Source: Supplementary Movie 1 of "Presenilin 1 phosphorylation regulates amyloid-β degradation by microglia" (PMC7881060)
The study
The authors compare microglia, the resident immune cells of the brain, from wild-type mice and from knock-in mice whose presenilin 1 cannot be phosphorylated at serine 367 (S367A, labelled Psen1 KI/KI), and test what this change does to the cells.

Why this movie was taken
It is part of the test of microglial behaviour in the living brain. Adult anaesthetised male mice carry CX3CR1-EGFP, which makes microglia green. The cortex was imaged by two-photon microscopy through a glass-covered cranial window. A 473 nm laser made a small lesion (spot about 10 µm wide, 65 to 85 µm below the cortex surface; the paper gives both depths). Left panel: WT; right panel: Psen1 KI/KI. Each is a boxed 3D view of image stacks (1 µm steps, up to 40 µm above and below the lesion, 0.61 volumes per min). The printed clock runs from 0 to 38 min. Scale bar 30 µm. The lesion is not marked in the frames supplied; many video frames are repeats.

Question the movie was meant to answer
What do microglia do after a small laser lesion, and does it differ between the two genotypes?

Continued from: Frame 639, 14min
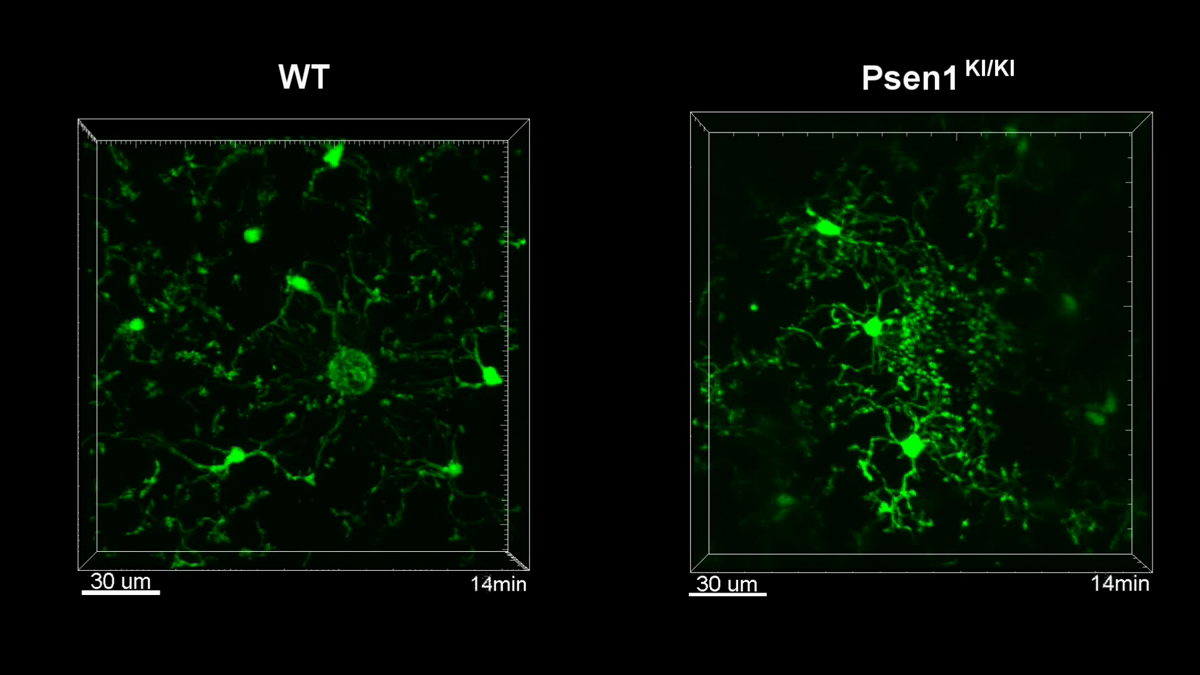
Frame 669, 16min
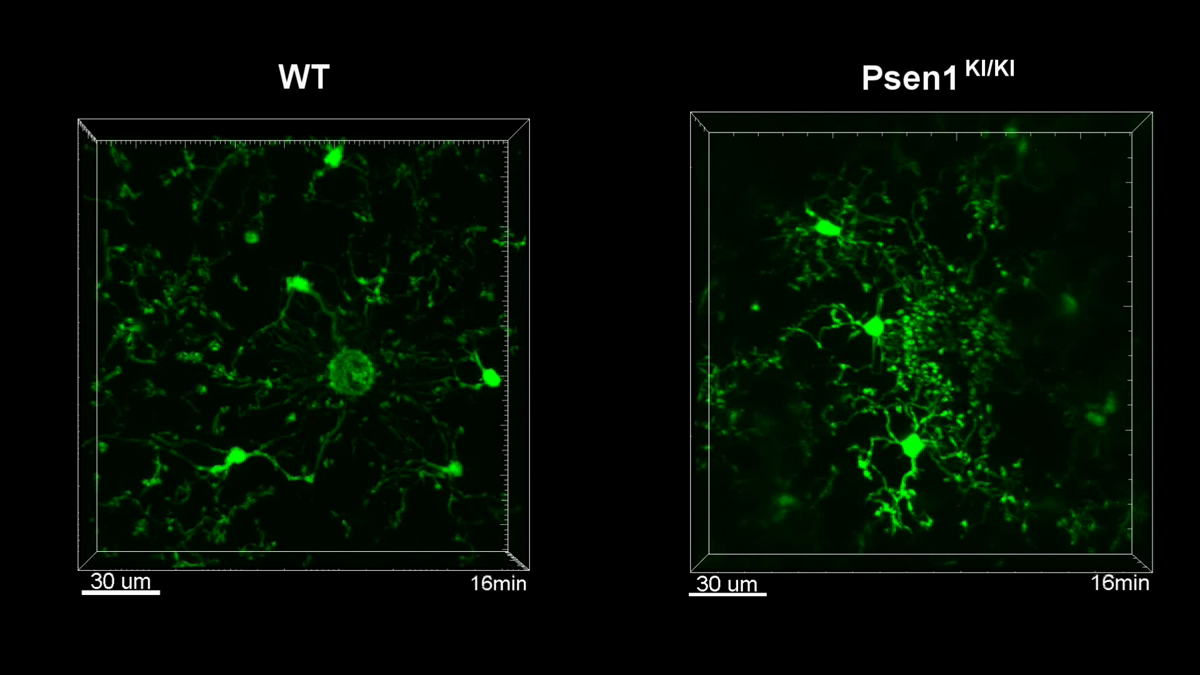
WT microglia are holding the barrier. Their shell stays about 18 µm across at 16 minutes, which supports my reading that the tips have run out of room to advance. The nearest cell keeps its arm in the shell, and more faint, straight processes now fan toward it from the surrounding tissue. One outlying soma drops out, and the two-lobed body, already smaller at 12 minutes, shrinks to a dim remnant while nearby branches persist. Both lay at the same end of the sampled depths, so a slow depth shift carrying that end out of the volume explains the pair better than migration or death. The new faint processes, and the arm thickening I noted earlier, may be partly a depth effect too.

Knock-in microglia are still remodelling. Beside the middle cell, tips become finer and more closely packed, the facing column gains tips, and a few begin to bridge the dark space between them. The tips form a broad patch roughly 45 µm across, with somata fixed, and its near front creeps about 1 µm farther from the middle cell. Convergence thus continues without S367 phosphorylation, but the space WT tips had closed by 8 to 10 minutes is still open here.

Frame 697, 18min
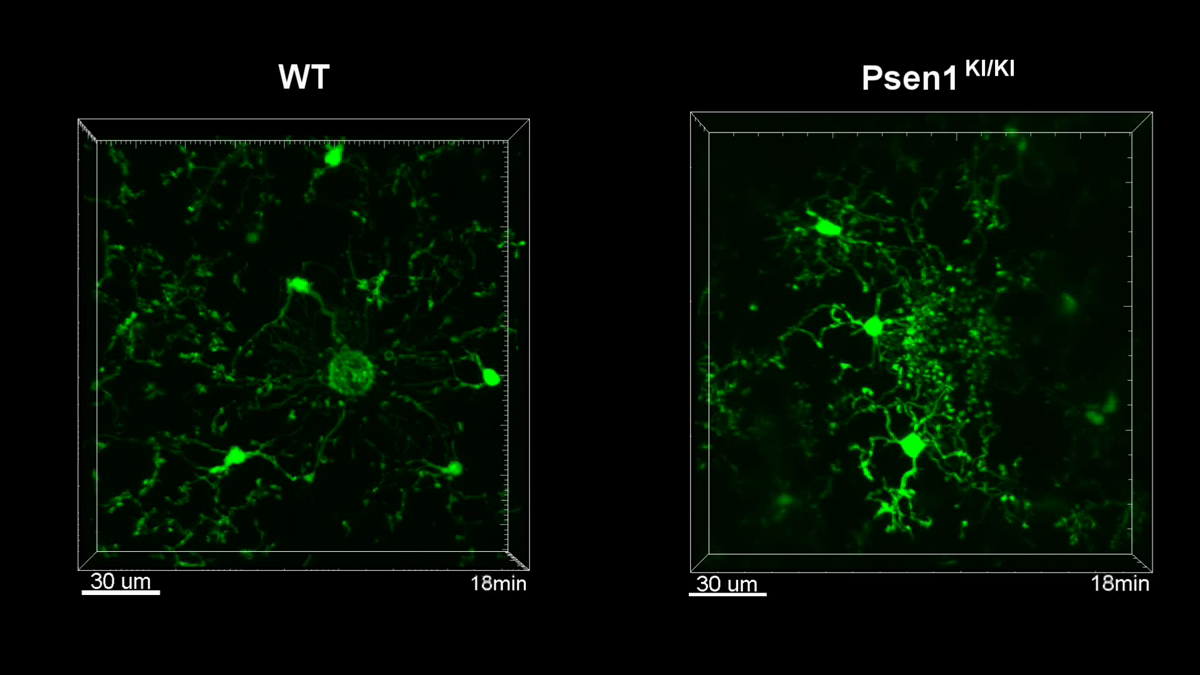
Knock-in microglia are still recruiting process tips toward the probable lesion, while the WT barrier simply persists. Fine tips from the middle cell now spread farther into the dark space and blur its border with the facing column. The lower cell loses a swelling on a branch pointing away, while its branches toward the patch look longer and more continuous, and the upper cell also reaches down toward it. With all three somata fixed, the arbors are probably shifting membrane and cytoplasm from away-facing to lesion-facing branches. The crowded front beside the middle cell advances about 1 µm in this 2-minute step, so the patch is filling its dark centre by a slow inward creep, several times slower than the WT front was. Its edge is also looser than WT's ever was at that size.

In WT, the shell stays near 18 µm with its radial arms attached. The two-lobed body fades almost completely while nearby branches persist, favouring continued depth drift. Beside the shell, one process ends in a small ring 3 to 4 µm across, perhaps a tip folded around debris, though no debris is labelled.

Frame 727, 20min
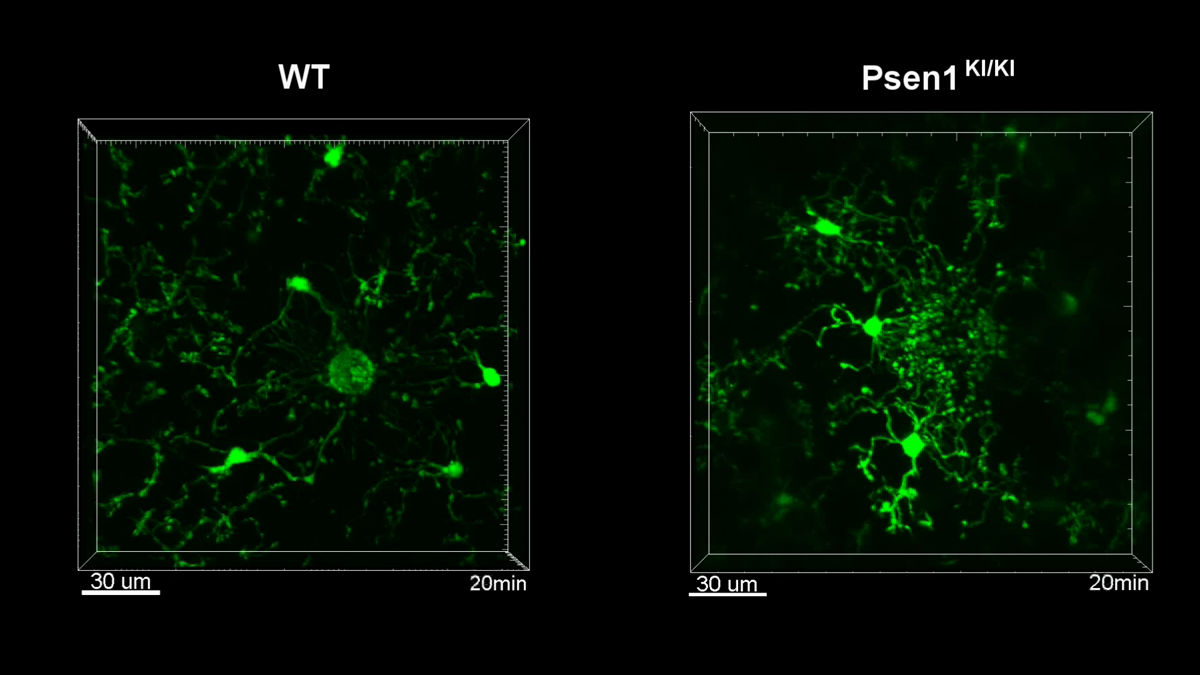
WT microglia are still holding the barrier, but its surface texture changes. In a single volume step after 18 minutes, the shell's open mesh becomes more evenly filled with EGFP, while its diameter stays near 18 µm. A brighter knot to one side has been present since the shell closed and is still there, so some tips have stayed clumped for several minutes as the rest spread. The enclosing tips are probably flattening and spreading over one another, although the depth drift noted earlier could also expose a different face of the shell. The nearest cell's arm stays attached, and the lower neighbour still sends a long, kinked process to the shell, so more than one fixed soma maintains this barrier.

Knock-in microglia keep redistributing tips inward. Tips near the middle cell look less crowded as their leading edge moves about 1 µm farther into the formerly dark space, which brightens, and more swellings line its far side. The middle cell's away-facing branch also loses some reach, as expected if its arbor is being redeployed. The patch is becoming more evenly populated but has not contracted into a shell, so the lag behind WT persists.

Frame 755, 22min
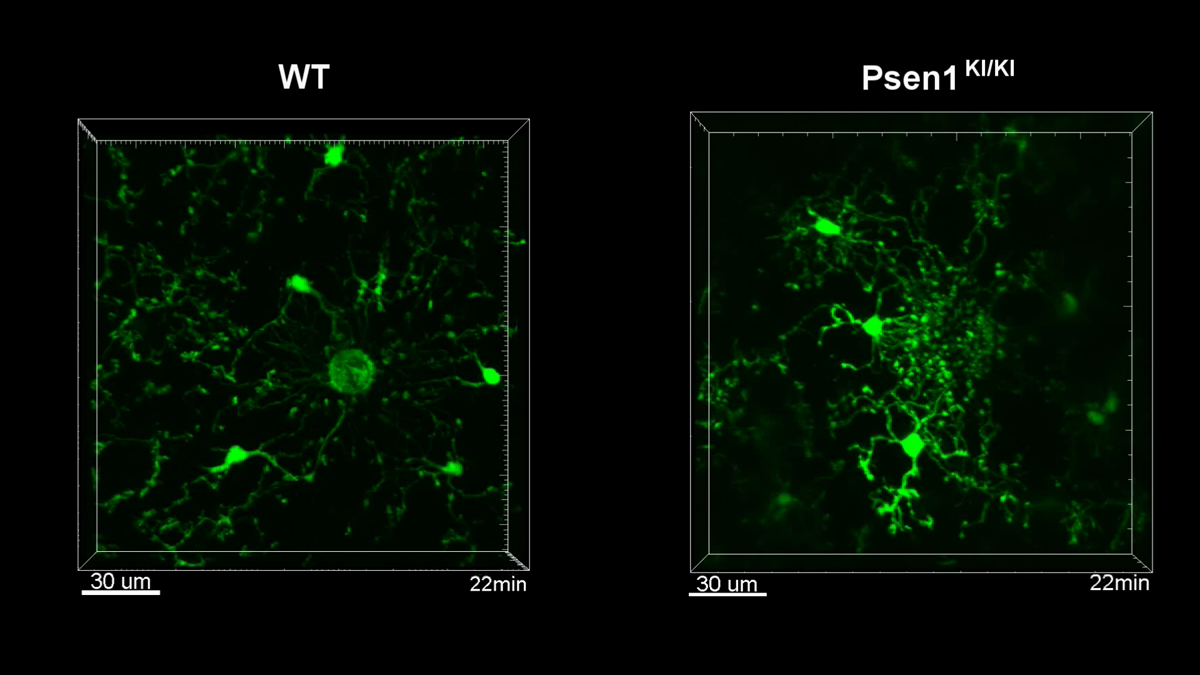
WT microglia keep the barrier closed while rearranging its surface. The shell stays near 18 µm across, but the brighter knot that had persisted on one side for about 10 minutes draws out into a streak across the shell, leaving a more even surface with a defined rim. The knot was therefore a long-lived but not permanent cluster, fitting tips that still spread and shift against their neighbours, though a small depth change could also alter the texture. Fine radial processes continue to reach the shell, and the lower neighbour's kinked arm stays committed to it.

Knock-in microglia still feed the probable lesion from fixed somata. Thin branches from the upper cell now run more continuously down into the patch, and swollen tips give way in places to finer tips and threads. The lower part of the far column thins as its tips move up, and the leading tips beside the middle cell gain another micrometre, so the patch is still drawing slowly inward. Its loose border shows no closed shell. Losing S367 phosphorylation has not stopped these cells' directed growth; in this pair, enclosure is what lags.

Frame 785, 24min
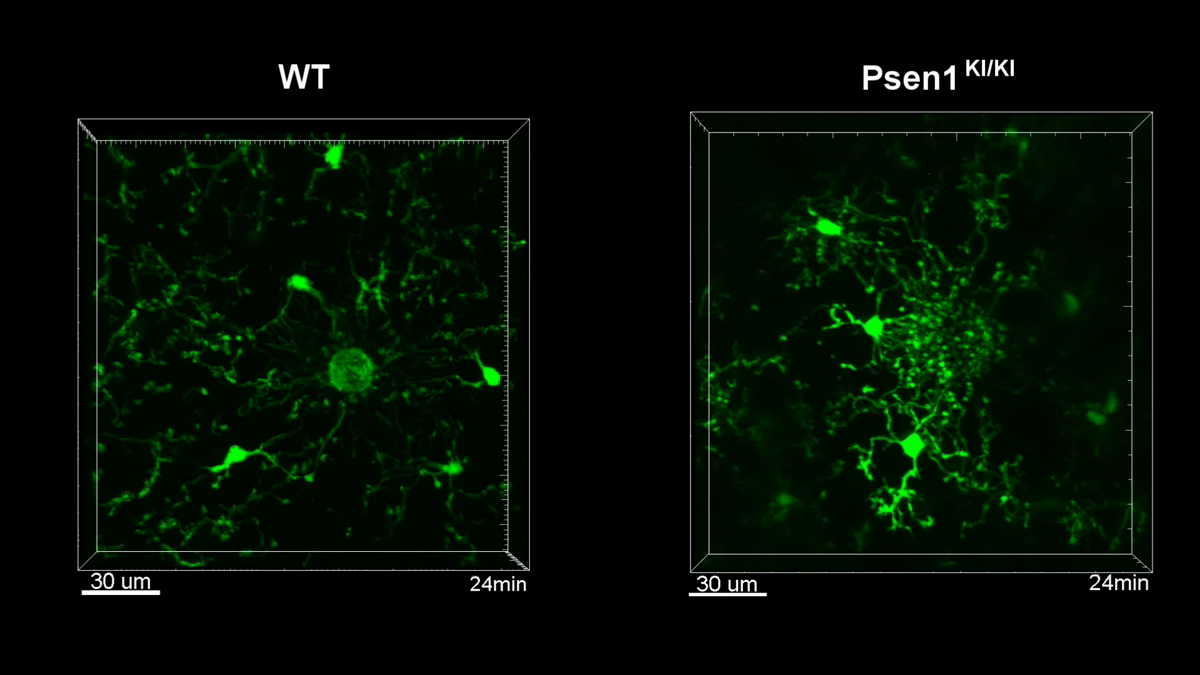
WT microglia maintain their barrier without further advance: the shell stays near 18 µm across with the nearest cell's arm still attached. The lower neighbour's kinked process looks thinner and more broken near its bend, while the outlying soma below the shell shrinks and the one beside it becomes more elongated. Such scattered changes in a single volume step fit continued depth drift better than withdrawal from the lesion.

Knock-in microglia have nearly closed the dark space between their opposing fronts. The leading tips beside the middle cell advance another 2 to 3 µm, and tips now occupy most of what was an empty strip. The middle cell's away-facing loop loses its drooping end, while fine branches from the same soma run more continuously into the patch. The lower cell keeps thick branches aimed upward into it. This loss and extension on opposite sides of a fixed soma suggests polarised actin remodelling. Overall motion toward the patch is about half what it was in the first 20 minutes, so these cells are approaching the end of their advance with a loose patch of tips and no compact shell.

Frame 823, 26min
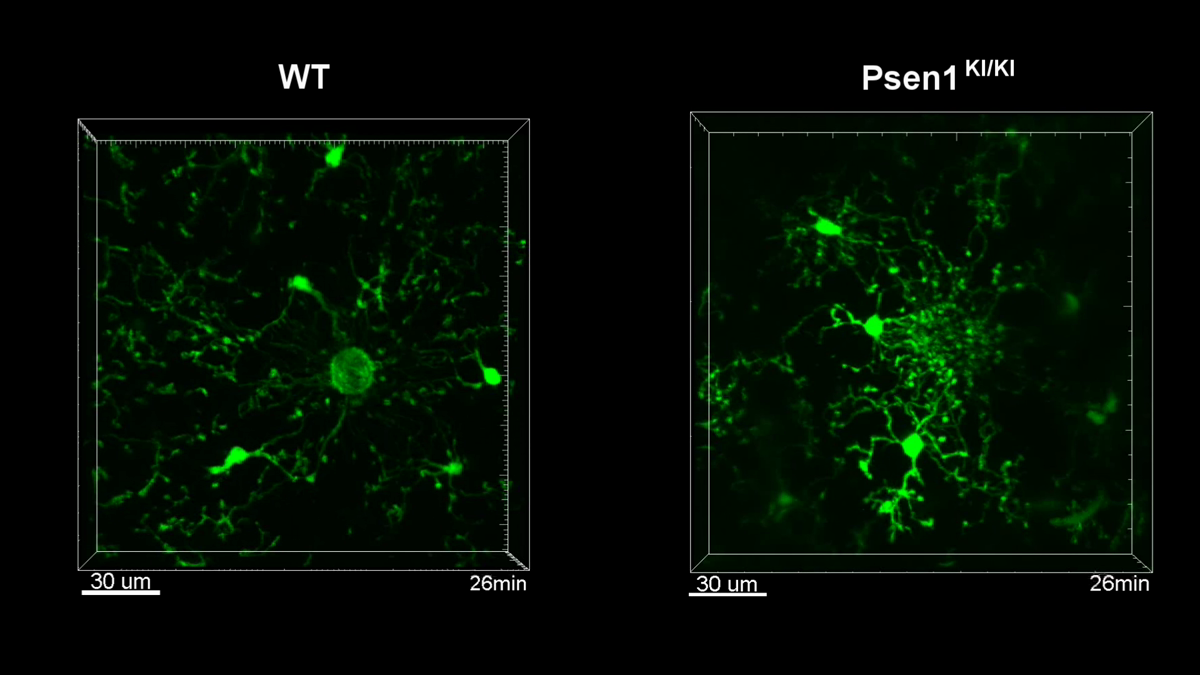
Knock-in microglia bring their opposing fronts together. Over the two volume steps of this interval the last dark strip between them fills with tips, about 25 minutes into the recording, whereas WT tips had met by 8 to 10 minutes. The middle cell's lesion-facing tips draw out into fine threads, roughly parallel near its fixed soma and packed more tightly in the upper patch. Growing processes would align like this if they followed one gradient, although none is shown. The lower part of the patch looks looser as its tips move up, but there is still no closed shell. In the last step a bright knot forms within the lower cell's away-facing bush, but the bush keeps its size, so that cell is not clearly retracting its far side. Its thick branches entering the patch persist and look more continuous.

In WT, the shell stays near 18 µm with its arms attached, and its centre is becoming dimmer than its rim, as if the covering tips were thinning over the core. The lower neighbour's kinked process remains traceable, supporting depth drift rather than withdrawal as the reason it looked broken at 24 min.

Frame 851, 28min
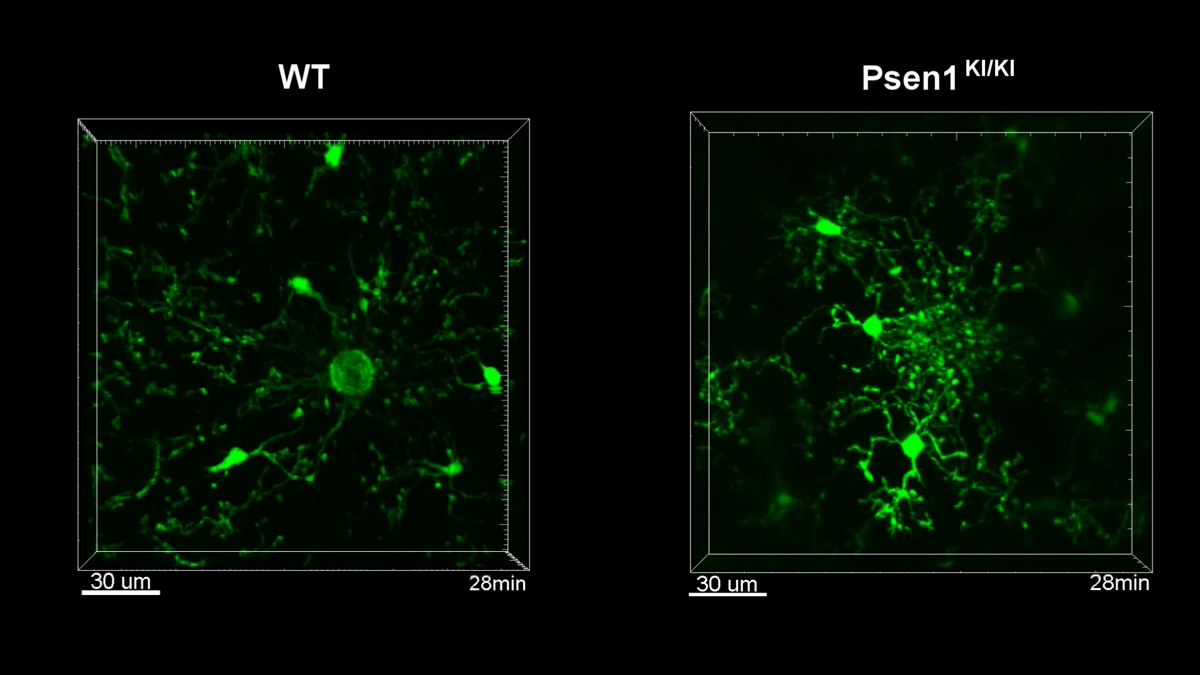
WT microglia hold their barrier at about 18 µm, with somata fixed and no renewed advance. The nearest cell's arm keeps its width and brightness where it enters the shell, and the lower neighbour's kinked process stays continuous, so both cells remain committed. One outlying soma shows streaked edges at this moment, probably brief tissue motion during the scan.

Knock-in microglia still remodel without enclosing a core. Fine threads in the patch give way in places to separate swollen tips, so its processes keep changing shape, and its border stays loose. The middle cell's away-facing loop hardly changes. The knot in the lower cell's far bush opens into a fan of fine branches, and the bush gains a little area. That cell probably keeps some surveillance on its far side while its thick branches remain committed to the probable lesion.

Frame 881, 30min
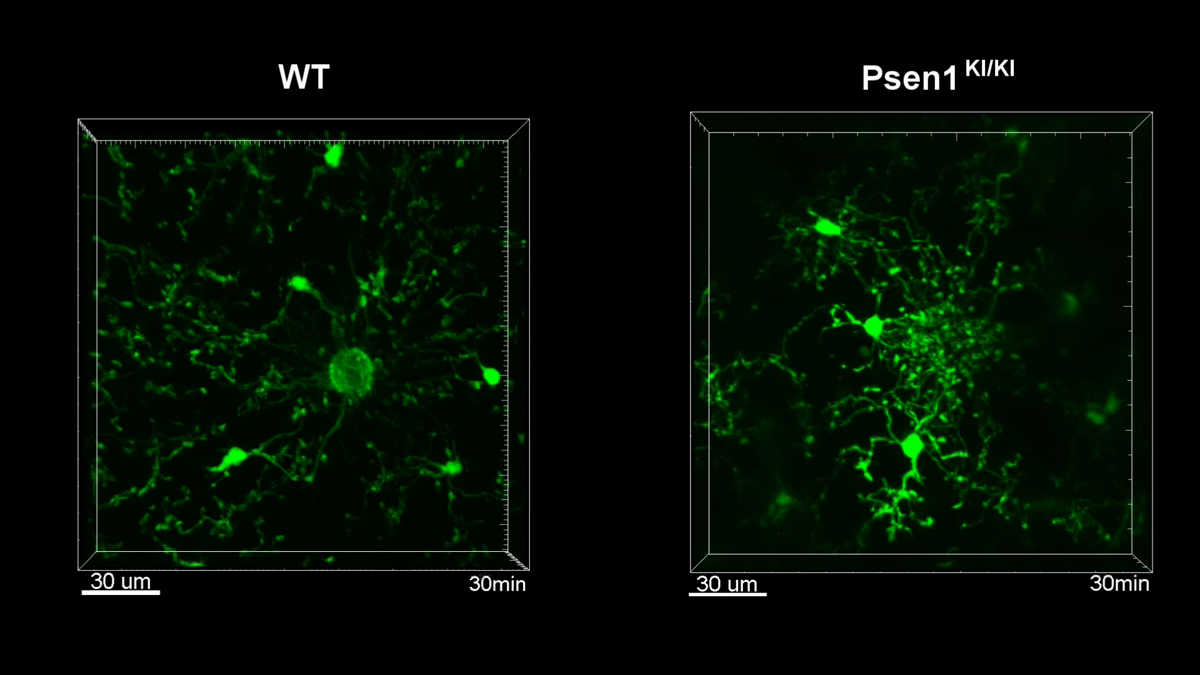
WT microglia keep the probable lesion enclosed, with the shell still about 18 µm across and no renewed advance. Its rim becomes slightly more granular in the single volume step of this interval, so the packed tips may still be shifting locally, although a small depth change could do the same. The nearest cell's arm stays attached but is fainter close to the shell, and its soma looks smaller too. That shared change favours a small depth shift over loss of cytoplasm from the arm. The outlying soma's streaked edge is gone, so it was a brief motion effect, and the lower neighbour's kinked process persists.

Knock-in microglia still exchange swollen tips and fine threads within a patch roughly 45 µm across, fed by the same fixed somata. The middle cell's away-facing loop remains traceable, so its retreat on that side is incomplete, although it has lost most of its other far-side branches since the start. Late in the recording, these cells are still committed to the site without forming a closed shell, so the difference from WT persists in this pair.

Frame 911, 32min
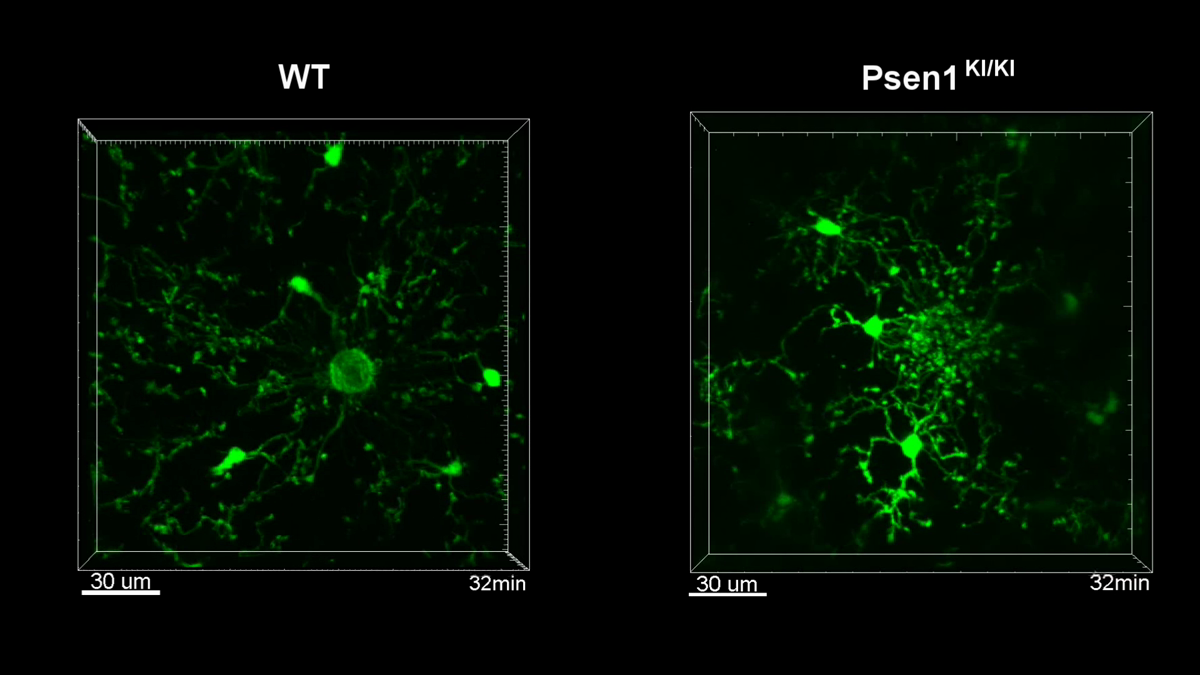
WT microglia still hold the barrier, with the shell near 18 µm across and the somata fixed, so the enclosure has neither advanced nor loosened. In the single volume step of this interval, the shell's rim becomes smoother and more continuous than its granular look at 30 min. That granularity was therefore short-lived, fitting tips that still shift locally against one another or a slightly different depth. The lower neighbour's process fades at its bend, although the stretch reaching the shell persists, and its soma loses some of its outward taper. Among the WT arbors farther out, bead-like pieces rearrange into finer strings. These processes may still be surveying beyond the barrier, but a depth shift could produce all of these changes.

Knock-in microglia keep their broad patch at roughly 45 µm, supplied by the same three somata. Swellings and threads exchange within it, and the lower cell retains both its thick branches into the patch and its far-side bush. Recruitment is sustained but appears to have reached a plateau without compaction, so the difference from WT persists in this pair.

